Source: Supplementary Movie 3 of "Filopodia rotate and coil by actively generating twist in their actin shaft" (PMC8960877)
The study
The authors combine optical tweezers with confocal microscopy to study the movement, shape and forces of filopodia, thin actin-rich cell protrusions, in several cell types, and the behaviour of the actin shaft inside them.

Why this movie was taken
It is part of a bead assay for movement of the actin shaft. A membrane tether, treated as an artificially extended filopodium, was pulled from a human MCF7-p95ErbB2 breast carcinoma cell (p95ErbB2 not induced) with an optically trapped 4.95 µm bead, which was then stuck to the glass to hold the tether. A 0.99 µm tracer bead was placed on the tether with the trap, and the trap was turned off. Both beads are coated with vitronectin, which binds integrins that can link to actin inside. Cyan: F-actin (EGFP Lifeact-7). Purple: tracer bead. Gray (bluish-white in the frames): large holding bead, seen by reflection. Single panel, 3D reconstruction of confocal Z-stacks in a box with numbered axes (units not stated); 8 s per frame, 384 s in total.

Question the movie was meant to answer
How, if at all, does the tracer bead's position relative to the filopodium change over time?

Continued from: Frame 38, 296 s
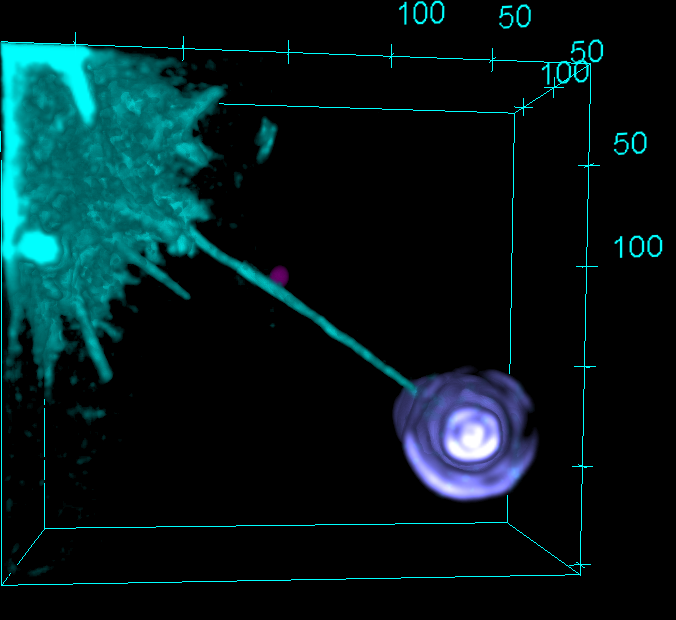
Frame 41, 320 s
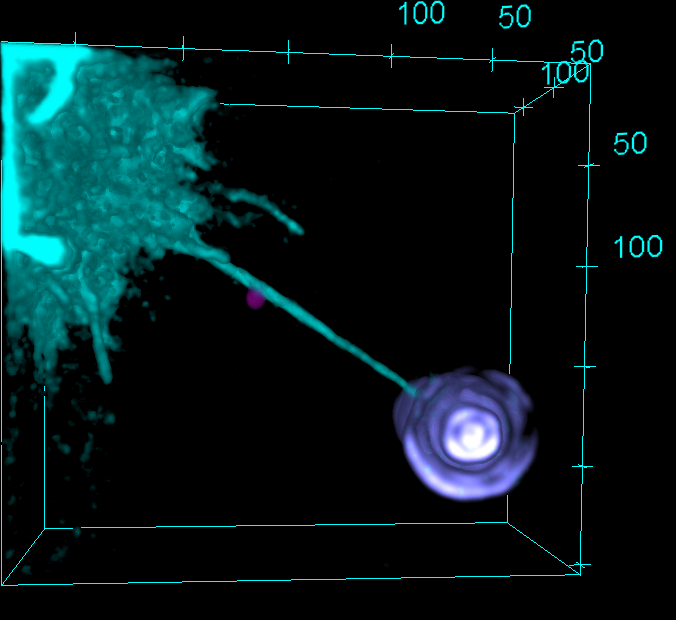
The actin core keeps turning with the same handedness. The tracer bead slips partly behind the F-actin from the upper flank at 304 s, emerges on the lower flank by 312 s and clears the shaft further by 320 s. It last emerged there at 272 s, so this turn took about 40 s: the 56 s front-to-front interval reflected the earlier pause, not a lasting slowdown. The bead hardly moves axially until 304 s, then shifts about a third of its diameter toward the cell. Slow rearward flow or a tilted orbit could each explain that. The shaft stays nearly straight.

The lower-edge filopodium continues pivoting toward the tether, reaches its base by 312 s and lies along it by 320 s. This is consistent with zippering, though overlap in depth remains possible. On the other side, a short filopodium beside the tether at 304 s gives way to faint segments, then a long arched one, whose identity is unresolved. The thick filopodium over the cell body sweeps steadily away from the tether and curves, as torque on its core or pivoting at its base could produce.

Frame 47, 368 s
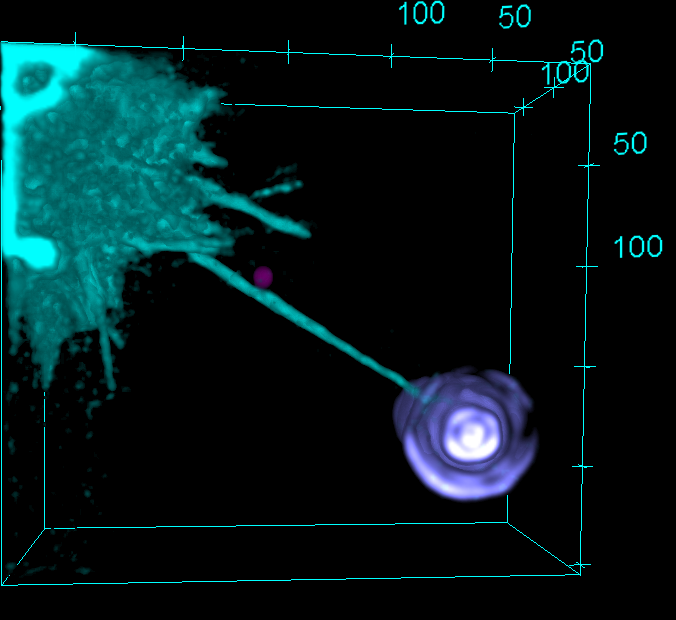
The actin core turns more slowly now, and for part of this passage its direction is less certain. The tracer bead goes from the lower flank to the edge of the shaft by 328 s, lies over or within its F-actin signal from 336 to 352 s, and reaches the upper flank only by 360 s: half a turn in about 40 s, against about 16 s before 296 s. A front passage would keep the handedness, but Lifeact signal veils and surrounds the bead more strongly than in earlier passages, then clears completely by 360 s. F-actin may have gathered briefly around its integrin contacts and resisted rotation. The filopodium lying along the tether reaches to within about a bead diameter of it at 336 s, so contact with that neighbour could equally have slowed it. A reversal behind the shaft remains possible. The bead advances about a third of its diameter cellward by 352 s, then partly gives this back, so a tilted orbit again explains much of the step.

At the base, the filopodium lying along the tether has freed its tip by 352 s and stands off as a stub by 368 s, which argues against lasting zippering. Of two upper filopodia joined by a strand at 336 s, one persists; the other appears to swing away from the tether.

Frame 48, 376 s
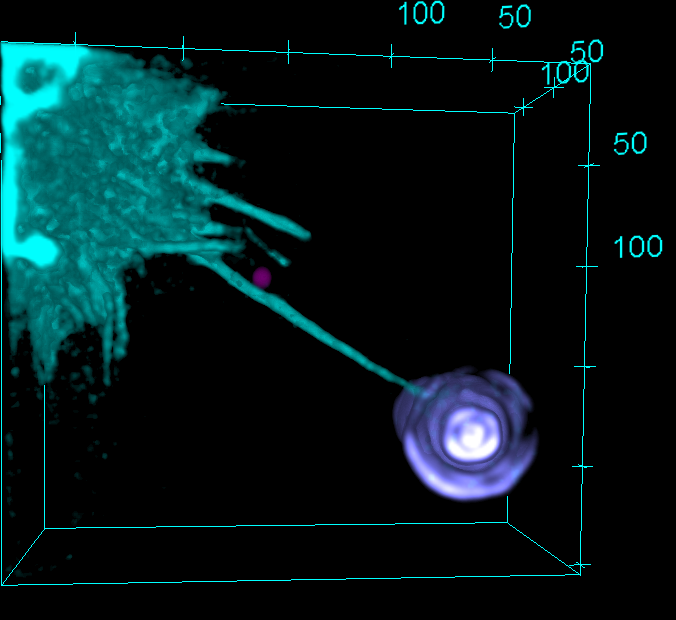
The actin core shows no visible turning during this step: the tracer bead holds its place on the upper flank, as it has since about 360 s, with no net movement toward the cell. It also lingered on this flank before 80, 160 and 256 s, but it has dwelt just as long on the opposite flank, around 88 to 96, 128 to 136 and 272 to 280 s. Much of such a pause can be only apparent, because a bead rounding either flank moves mostly in depth, so one step does not show that rotation has met resistance; a slipping integrin link or torque building up remains possible. The shaft stays nearly straight, so nothing visible suggests that stored torsion is buckling it.

The natural filopodia keep moving while the bead rests. The thin strand above the long upper filopodium disappears, and a thin segment now lies on its other side, pointing toward the tether; one filopodium sweeping across could explain this, but its path is not resolved. The long filopodium itself barely moves, while two lower-edge ones come to lie parallel, so each filopodium probably has its own drive rather than being carried by movement of the whole cell.

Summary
Lifeact shows an F-actin core running from the MCF7 cell to the holding bead, continuous except near 192 s. The tracer bead's vitronectin probably engages integrins linked to that core, so the bead reports its motion. From 0 s the bead circles the shaft in one predominant direction: front, flank nearer the upper filopodia, behind, opposite flank. Front passages at 16, 64, 104 and 144 s give 40 to 48 s per turn. Turning probably quickens to about 30 s per turn between 144 and 232 s, then becomes uneven, with a slow stretch around 240 to 256 s, a slow passage at 328 to 352 s and another rest at the end. The bead also travels about four of its own diameters toward the cell, roughly 10 nm/s, fairly steadily until 280 s and more slowly after, as expected from slow retrograde flow. While turning is fastest, the core near the holding bead thins from about 144 s, parts at 192 s and re-forms by about 240 s. The shaft bends beside the bead at 48 and 88 s and undulates at 200 s, but stays nearly straight during much of the turning. Meanwhile natural filopodia sweep, cross, draw together and separate independently.

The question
The movie clearly shows that the tracer bead orbits the filopodium while drifting cellward. It makes about eight turns, or seven if the unresolved step from 160 to 176 s was a reversal; the slow passage at 328 to 352 s adds similar doubt. The bead lies partly behind the shaft at 0 s, in front at 64 s, and on opposite flanks at 168 and 176 s. Comparing the same flank at 160 and 376 s gives a cellward shift of about two diameters, which a tilted orbit cannot explain. It only partly answers what moves the bead: persistent direction favours a rotating, rearward-flowing core, and the thin stretch of F-actin also shifts cellward, but rolling or membrane coupling is not excluded without a membrane-only bead for comparison.

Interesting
First, rotation and cellward drift together trace a helix advancing roughly half a micrometre per turn, but its handedness is not settled by the picture. As displayed, the bead turns clockwise seen from the tip, a right-handed path; the authors' caption says counterclockwise, and the box's numbered axes form a left-handed set, so the view is probably mirrored. Counterclockwise turning with rearward drift is a left-handed helix, the motion reported for growth-cone filopodia and attributed there to myosin V at the base (PMC5736583). I am confident of the helix, fairly confident of the mirroring and unsure of the motor; calibrated Z-stacks and myosin or formin inhibition would test it.

Second, the bead keeps turning while the F-actin core is thinned or broken on its tip side. The drive therefore probably lies toward the cell, and a looser anchor may explain the faster turning. The thinnest point moves about two bead diameters cellward in 96 s, some 20 nm/s and faster than the bead, as flowing actin with a slipping link would give; uneven refilling could exaggerate this. I am confident of the break, unsure of the causal link; cutting the core near the tip with a laser would test it.

Third, natural filopodia sweep without shared timing, and neighbours draw together, then separate. Each may have its own rotary drive, with only transient adhesion. I am confident of the sweeping but not its cause; tracking tips in 3D during myosin inhibition, with a membrane marker to reveal contacts, would test it.

